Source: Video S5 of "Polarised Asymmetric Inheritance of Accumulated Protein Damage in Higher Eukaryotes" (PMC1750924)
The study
The authors express aggregation-prone polyglutamine proteins in cultured mammalian cells and ask how cells that carry protein inclusions behave over time, including whether and how they go through cell division. Inclusions in these cells can be a single perinuclear body at the microtubule organizing center (an aggresome), or nuclear and/or multiple scattered inclusions.

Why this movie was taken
It is one of a set of live recordings of cells with different inclusion states. Hamster O23 lung fibroblasts were transiently transfected with EGFP-HDQ74, a huntingtin exon-1 fragment with 74 glutamines fused to EGFP (green, the only channel). Diffuse green is protein without detectable aggregates; compact bright green bodies are inclusions. There is no DNA, membrane or centrosome marker. Neighbouring cells may also express the protein, at various levels. Single panel; each frame is a confocal projection of 14 planes, each about 1 µm thick, at 37 °C. Frames are 10 min apart, 96 frames, so about 16 h. No clock or scale bar is visible in the frames supplied.

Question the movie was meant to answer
What happens over time to an O23 cell containing aggregated polyglutamine protein, to its inclusions, and to its ability to divide, and with what timing?

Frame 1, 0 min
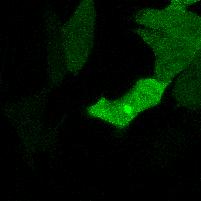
These hamster lung fibroblasts are making EGFP-HDQ74, a huntingtin fragment whose 74-glutamine tract can self-associate into insoluble aggregates. Aggregation of such proteins is known to be nucleation-dependent and to rise steeply with concentration. In many cells, small aggregates are carried by dynein along microtubules to the microtubule organizing center, where they collect as an aggresome beside the nucleus. That site matters for division, because the centrosome must duplicate and its two copies separate to form the spindle poles. The movie asks whether a cell carrying such a body can still round up, divide and split its contents, and where the inclusion goes.

At the start, the central cell has already passed the aggregation threshold: it holds one compact inclusion yet keeps abundant diffuse protein, so there is still plenty of material to feed growth. Its dimmer neighbours contain only diffuse protein, which fits a dependence on expression level, though aggregates too small to resolve could be present. The cell is spread and angular, which suggests interphase. A single body well inside the cell is what an aggresome would look like, but without nuclear or centrosome markers a nuclear or other cytoplasmic inclusion remains possible.

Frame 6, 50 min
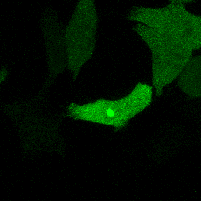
The inclusion-bearing cell is crawling, so at this stage the aggregate is not stopping the actin and adhesion machinery from working. It pushes its front away from the brighter neighbour as a tapering protrusion, mostly between 20 and 40 min. The opposite end draws in behind it and a gap opens between the two cells by 50 min, probably as rear adhesions are released and actomyosin contracts. A side protrusion that spread early is partly withdrawn, leaving the cell more elongated along one axis. This spread, polarised shape still indicates interphase, with no mitotic rounding.

The inclusion stays single and travels with the cell body, keeping a roughly central place. That fits anchorage near the nucleus and centrosome, as in an aggresome, but an inclusion inside the nucleus would be carried along too. It shows no clear growth, and diffuse HDQ74 remains plentiful, so any recruitment is slow over 50 min. The neighbours still show no obvious inclusions.

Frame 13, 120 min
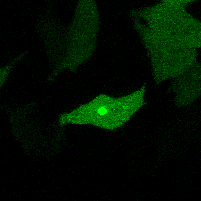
The inclusion is now recruiting HDQ74: it becomes rounder and about a fifth to a quarter larger in area between 50 and 120 min. The diffuse signal in the same cell dips by roughly a tenth, but the diffuse neighbours dim by a similar fraction, so bleaching or a shared imaging change could explain most of that fall. Recruitment is therefore best supported by the growing body itself, and the soluble pool is still large enough to hide the loss. The inclusion's saturated signal means that only its size reports growth. No second inclusion appears, which favours growth of the existing site over new nucleation.

The cell keeps crawling slowly away from the brighter neighbour. Its front is ragged and partly withdrawn around 70–80 min, then re-extends as a narrow process by 110–120 min; the opposite end draws in to thin points, probably retraction fibres still held by adhesions. A slightly dimmer area beside the inclusion late on might be the nucleus, which would suit a perinuclear aggresome, but this is tentative. The spread, spindle-like shape still shows no mitotic rounding.

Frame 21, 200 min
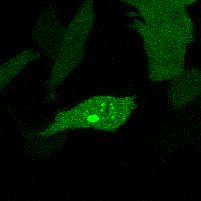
The cell has begun nucleating new aggregates as well as feeding its first one, which revises the earlier view that growth at the existing site was favoured. Faint HDQ74 foci emerge around 150 min, and by 190–200 min at least five distinct ones cluster around a dim patch on the rear side of the main inclusion. They appear within tens of minutes of each other, so soluble protein there probably crossed its nucleation threshold.

Their confinement suggests intranuclear inclusions, with the dim patch perhaps a nucleolus. Cytoplasmic foci might be expected to be carried by dynein to an aggresome, yet these do not visibly merge with the large body. In a projection, though, they could lie above or below the nucleus.

The main inclusion grows slightly and flattens into an oval displaced to one side of this region, as a body pressed against a nucleus might. The cell still crawls, retracting its rear process by 170 min and later extending a tapered front. It remains spread, without mitotic rounding, and neighbours remain diffuse.

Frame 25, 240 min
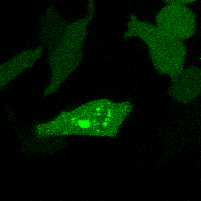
The cell now carries a mixed inclusion load: its secondary HDQ74 foci persist and modestly grow, and some join into a broken chain beside the dim patch. This cluster largely keeps its arrangement as the cell moves, while the main inclusion, little changed in size, drifts slightly away toward the front. That independent movement suggests separate compartments, probably foci in the nucleus and the large body in the cytoplasm. However, a focus strengthening ahead of the main body by 240 min, and a faint one near the cell's lower margin, suggest that nucleation is not confined to the nucleus.

The cell stays spread and motile: its tapered front becomes a broad, blunt edge. A side process nearly reaches the dimmer neighbour at 210–220 min, then withdraws.

The bright neighbour, earlier treated as one cell, now resolves into at least two. One becomes round between 220 and 230 min, probably entering mitosis, although detachment is possible. It has no visible inclusion, making it a useful comparison.

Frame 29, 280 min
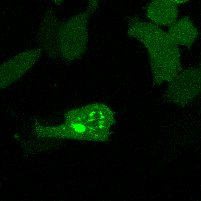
The inclusion-bearing cell is pulling itself together while its aggregates consolidate at two sites. The foci enlarge and join into short arcs, and by 280 min they nearly ring the dim patch, as deposits lining a nucleolus might. That strengthens the intranuclear reading without proving it. The focus that lay ahead of the main inclusion comes to abut it from 260 min, giving it a ragged edge. This is probably cytoplasmic aggregate gathering at an aggresome, perhaps carried by dynein, though overlap in the projection could mimic contact.

The rear corner thins to a thread by 270 min and is gone by 280 min, while the front narrows to a stalk. This probably reflects adhesion release and contraction. It is not mitotic rounding, since the cell remains polarised.

The rounded neighbour elongates by 250 min and becomes two smaller cells by 260 min, which then start to spread. This supports mitosis over detachment, with roughly 30 min from rounding to cleavage. HDQ74-expressing cells without visible inclusions can therefore divide under these conditions.

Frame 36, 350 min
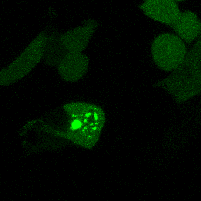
The inclusion-bearing cell keeps converting soluble HDQ74 into aggregate at many sites while it gives up its leading process. The foci around the dim patch thicken into short rods and arcs but keep their ring-like grouping, consistent with growth in place, probably in the nucleus. Smaller foci now also appear between this ring and the main inclusion, most clearly from 330 min. The main body changes from a ragged oval to a smoother, rounder mass without clear growth, perhaps because abutting aggregate has merged or compacted. Diffuse protein remains.

The front process thins steadily from 300 min to a faint, curved strand, and the body contracts into a wedge. Angular corners and residual attachments argue against mitotic rounding.

Meanwhile, a bright, inclusion-free neighbour goes from spread to nearly spherical between 330 and 350 min, probably entering mitosis. The dimmer neighbour, also inclusion-free, has drawn up into a compact oval by 330 min and is pinched into an hourglass at 340 min, with its total area almost unchanged. One cell constricting, probably an attempt at cleavage, fits better than two overlapping cells, but its two halves are still joined at 350 min. Earlier daughter cells continue spreading.

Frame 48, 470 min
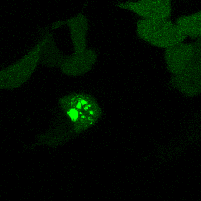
The inclusion-bearing cell continues to shift HDQ74 from its soluble pool into aggregate while losing its spread shape. Its diffuse signal falls gradually, by somewhat more than a tenth relative to the diffuse neighbours, with no abrupt step. This points to recruitment, though leakage or degradation could contribute. The main inclusion grows modestly and becomes knobbly as small foci abut it, and fine puncta now speckle the surrounding cell.

The foci around the dim patch join into a thick arch by 410–450 min, consistent with aggregate coating a nucleolus. By 470 min the arch appears as separate clumps and the patch is less distinct, perhaps through nuclear rotation or rearrangement.

The front strand withdraws by about 410 min. The faint sheet left beside the cell is a separate, very dim neighbour that was present at the start and that the front had crawled over. The cell then compacts over an hour, far slower than its neighbours' mitotic rounding, so contraction or stress is likelier than mitosis.

The bright neighbour that rounded at 350 min elongates and becomes two cells by 380 min, which then respread: a second inclusion-free division. The dimmer hourglass neighbour does not separate: one half narrows to a stalk by 430–470 min but stays joined to the other.

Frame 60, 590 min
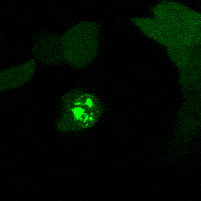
The inclusion-bearing cell stays compact for two hours without cleaving, whereas its dividing inclusion-free neighbours went from rounding to two cells in about 30–40 min. Prolonged mitotic arrest could also look rounded, but the outline is not yet a sphere and the ring of HDQ74 foci persists until at least 550 min. If that ring coats a nucleolus, which normally disassembles in mitosis, the cell is probably still in interphase. Its small corner protrusions withdraw, leaving a blunt lobe at 590 min. The very dim neighbour beside it shrinks from view after 550 min, probably by slipping under the cell, so its loss says nothing about the cell's own adhesion.

The ring is clear again at 490 min, so its apparent break-up at 470 min was probably reorientation. The main inclusion swings to the cell margin by 490 min, stays there until 550 min, then returns across the ring's edge by 570–590 min. This mobility supports separate compartments, with a cytoplasmic body moving around or over a possibly rotating nucleus. The ring's upper arc ends as one thick clump, through merging or a changed view. Total aggregate changes little, so visible recruitment is slowing, although the diffuse signal dips again after 560 min.

The dimmer hourglass neighbour regains a single outline by 490–530 min. Its constriction probably relaxed, though daughters pressed together could look alike.

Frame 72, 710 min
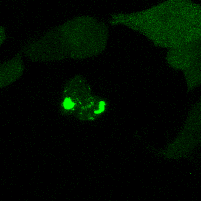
The inclusion-bearing cell now rounds up fully and then constricts, on a timetable like that of mitosis. Its blunt lobe is withdrawn between 590 and 600 min, it is nearly spherical at 600–610 min, and it is indented into two lobes by 630 min, as quickly as neighbours without inclusions went from rounding to cleavage. An attempted division is therefore plausible, but the lobes stay joined for the next 80 min and neither respreads. Cortical contraction, or a pinch that relaxes as in the dimmer neighbour, remains possible without a DNA marker.

The ring of HDQ74 foci breaks into two clumps at 600 min, just as the cell rounds. If it coated a nucleolus, nuclear disassembly could release it; simple reorientation is the alternative. The clumps move to the edge of one lobe and join into a curved rod by 680 min, though overlap could contribute. The main inclusion disappears at 630 min and returns near its former size at 650 min, so it probably left the imaged depth rather than dissolving. It then stays at the margin opposite the rod. Fine puncta persist in both lobes. Diffuse protein declines further, but its retention argues against gross membrane rupture. Inclusion-free neighbours remain spread.

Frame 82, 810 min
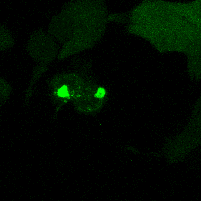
The inclusion-bearing cell remains a single, bilobed unit and begins tentatively to spread again, without completing division. Both lobes broaden from about 760 min, and by 810 min a fine process projects beside the main inclusion. Actin-driven protrusion and adhesion have probably partly recovered, which argues against irreversible collapse. A faint sheet on the side facing the dimmer neighbours from about 790 min matches the brightness of the very dim cell lost from view at 600 min, so it is probably that cell re-emerging rather than a lamella. The indentation has now lasted about three hours with no visible separation, making ordinary cytokinesis unlikely; stalled or failed cleavage cannot be excluded without a DNA marker.

The main HDQ74 inclusion stays similar in size within one lobe. The curved rod in the other shortens by 730 min and becomes a small, ring-like clump from 760 min, through compaction or a turned view. Its dip at 740 min reverses, so it did not dissolve. Puncta persist between the lobes, and neither large aggregate splits.

Beside the dimmer neighbour, a still fainter cell that has lain against it from the start becomes round by 780–800 min and shows two round bodies with a cleft between them at 810 min. This is probably another inclusion-free cell entering cleavage.

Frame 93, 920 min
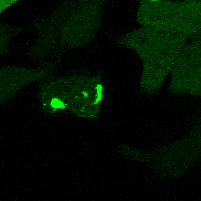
The inclusion-bearing cell is re-spreading as one apparent unit, so its long compaction has so far ended in neither visible division nor collapse. Its lobes broaden from about 850 min, and by 920 min the indentation is shallow and the side away from the main inclusion is straight-edged with angular corners, probably through renewed adhesion and cortical tension. This would suit recovery from interphase contraction, but also mitotic slippage or failed cytokinesis leaving one cell with extra DNA. A faint arc between the lobes at 900 min could be a nuclear edge or a boundary between closely apposed cells.

The HDQ74 inclusions are rearranged more than enlarged. The main body stays single and similar in size, shifting toward the margin by 920 min. The opposite clump shows an inward tail from 850 min, bends at 900 min, then becomes a marginal rod with a separate focus nearer the centre. Turning, stretching or breakage could explain this. Low diffuse signal and persistent puncta suggest that little more recruitment is occurring.

The cleft in the faintest neighbour is no longer resolved at 820 min, when one continuous, elongated outline spreads in its place. Closely pressed daughters and a reversed cleavage look alike here, so its division is unconfirmed.

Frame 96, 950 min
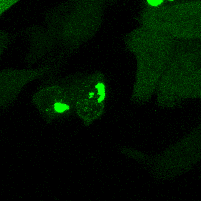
The inclusion-bearing cell ends the 16-hour recording spread over two connected domains, with no confirmed division. The notch between them deepens again from 930 min, so the shallowing at 920 min was temporary. At 950 min it is the deepest yet, but cytoplasm about as bright as the cell's own diffuse signal still appears to bridge the domains, and both edges extend small points of adhesion.

Between 930 and 950 min, a round, rimmed, speckled region sharpens beside the rod. This could be a nucleus, a rounded lobe or part of a separate cell. If it is a nucleus, the rod and its satellite focus lie at or outside its edge, weakening the earlier intranuclear reading. A fainter arc bounds the other domain, so two nuclei after failed cytokinesis, or two touching daughters, remain possible.

The rod becomes thicker without lengthening and the total bright aggregate area rises by about a quarter. Turning or compacting could bring more of the rod into view, but some renewed recruitment is possible. The main HDQ74 inclusion stays single and similar in size. Each domain thus holds one large aggregate, but these arose separately rather than by visible splitting of one inclusion.

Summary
EGFP-HDQ74 moves from a soluble pool into aggregates as new foci nucleate and recruit more protein. The central fibroblast begins with one compact inclusion and abundant diffuse protein, and crawls normally. The inclusion grows by 120 min. Secondary foci appear from about 150 min, clustered around a dim patch by 200 min, and thicken into rods and arcs by 350 min. Relative to diffuse neighbours, its soluble signal falls gradually from about 120 min, falls again between 560 and 740 min, then stays low. Bright aggregate area changes little from about 400 to 900 min apart from brief dips, and rises at the end.

The cell withdraws its leading process and compacts by 470 min. It becomes nearly spherical only at 600–610 min and bilobed by 630 min, with the main inclusion and a curved rod at opposite margins by 710 min. Re-spreading starts around 810 min, leaving two connected-looking domains at 950 min, each with one large aggregate. Meanwhile, two neighbours without visible inclusions round up and divide, forming two cells by 260 and 380 min. Two other inclusion-free neighbours pinch into two bodies, at 340 and 810 min, but later show one continuous outline.

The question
The movie answers this partly. The path of aggregation is clear: one inclusion at 0 min, multiple foci by 200 min, larger clumps by 350 min, and two main aggregates with sparse diffuse protein by 710 min. The cell survives, and its large inclusions neither dissolve nor visibly split between daughters.

Division is unresolved. The slow compaction to 590 min does not look mitotic, but the final rounding and constriction take only about 30–40 min, as in the dividing neighbours. A division attempt that starts near 600 min and then stalls is therefore plausible: the lobes stay joined from 630 to 950 min, more than five hours. Interphase contraction or very slow division could also explain this. One cell without DNA or membrane markers cannot show that inclusions caused it.

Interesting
1. Foci encircle a dim patch from about 200 to 550 min, break into two clumps as the cell rounds at 600 min, and form a marginal rod by 680 min. Aggregate may line a nucleolus and be released when the nucleus disassembles; confidence is low, since reorientation could look similar and the late rod may lie outside the nucleus. Nucleolar and lamina markers with full z-stacks would test this.

2. A neighbour without visible inclusions also becomes an hourglass at 340 min, stays joined, and regains one outline by 530 min. A stalled or reversed constriction may therefore not need inclusions, and could reflect cell contacts or imaging stress; closely pressed daughters are the alternative. The shape change is clear, its meaning is not. Membrane and histone markers, with a short-glutamine control imaged identically, would help.

3. The main inclusion and the rod hold opposite domains from 710 min, though they arose separately. A partial division could therefore give each daughter an aggregate without any inclusion splitting; alternatively, the separation could just reflect cell shape. Confidence is low to moderate. Histone, centrosome and membrane markers, with photoactivation of one domain to test cytoplasmic continuity, would distinguish these.

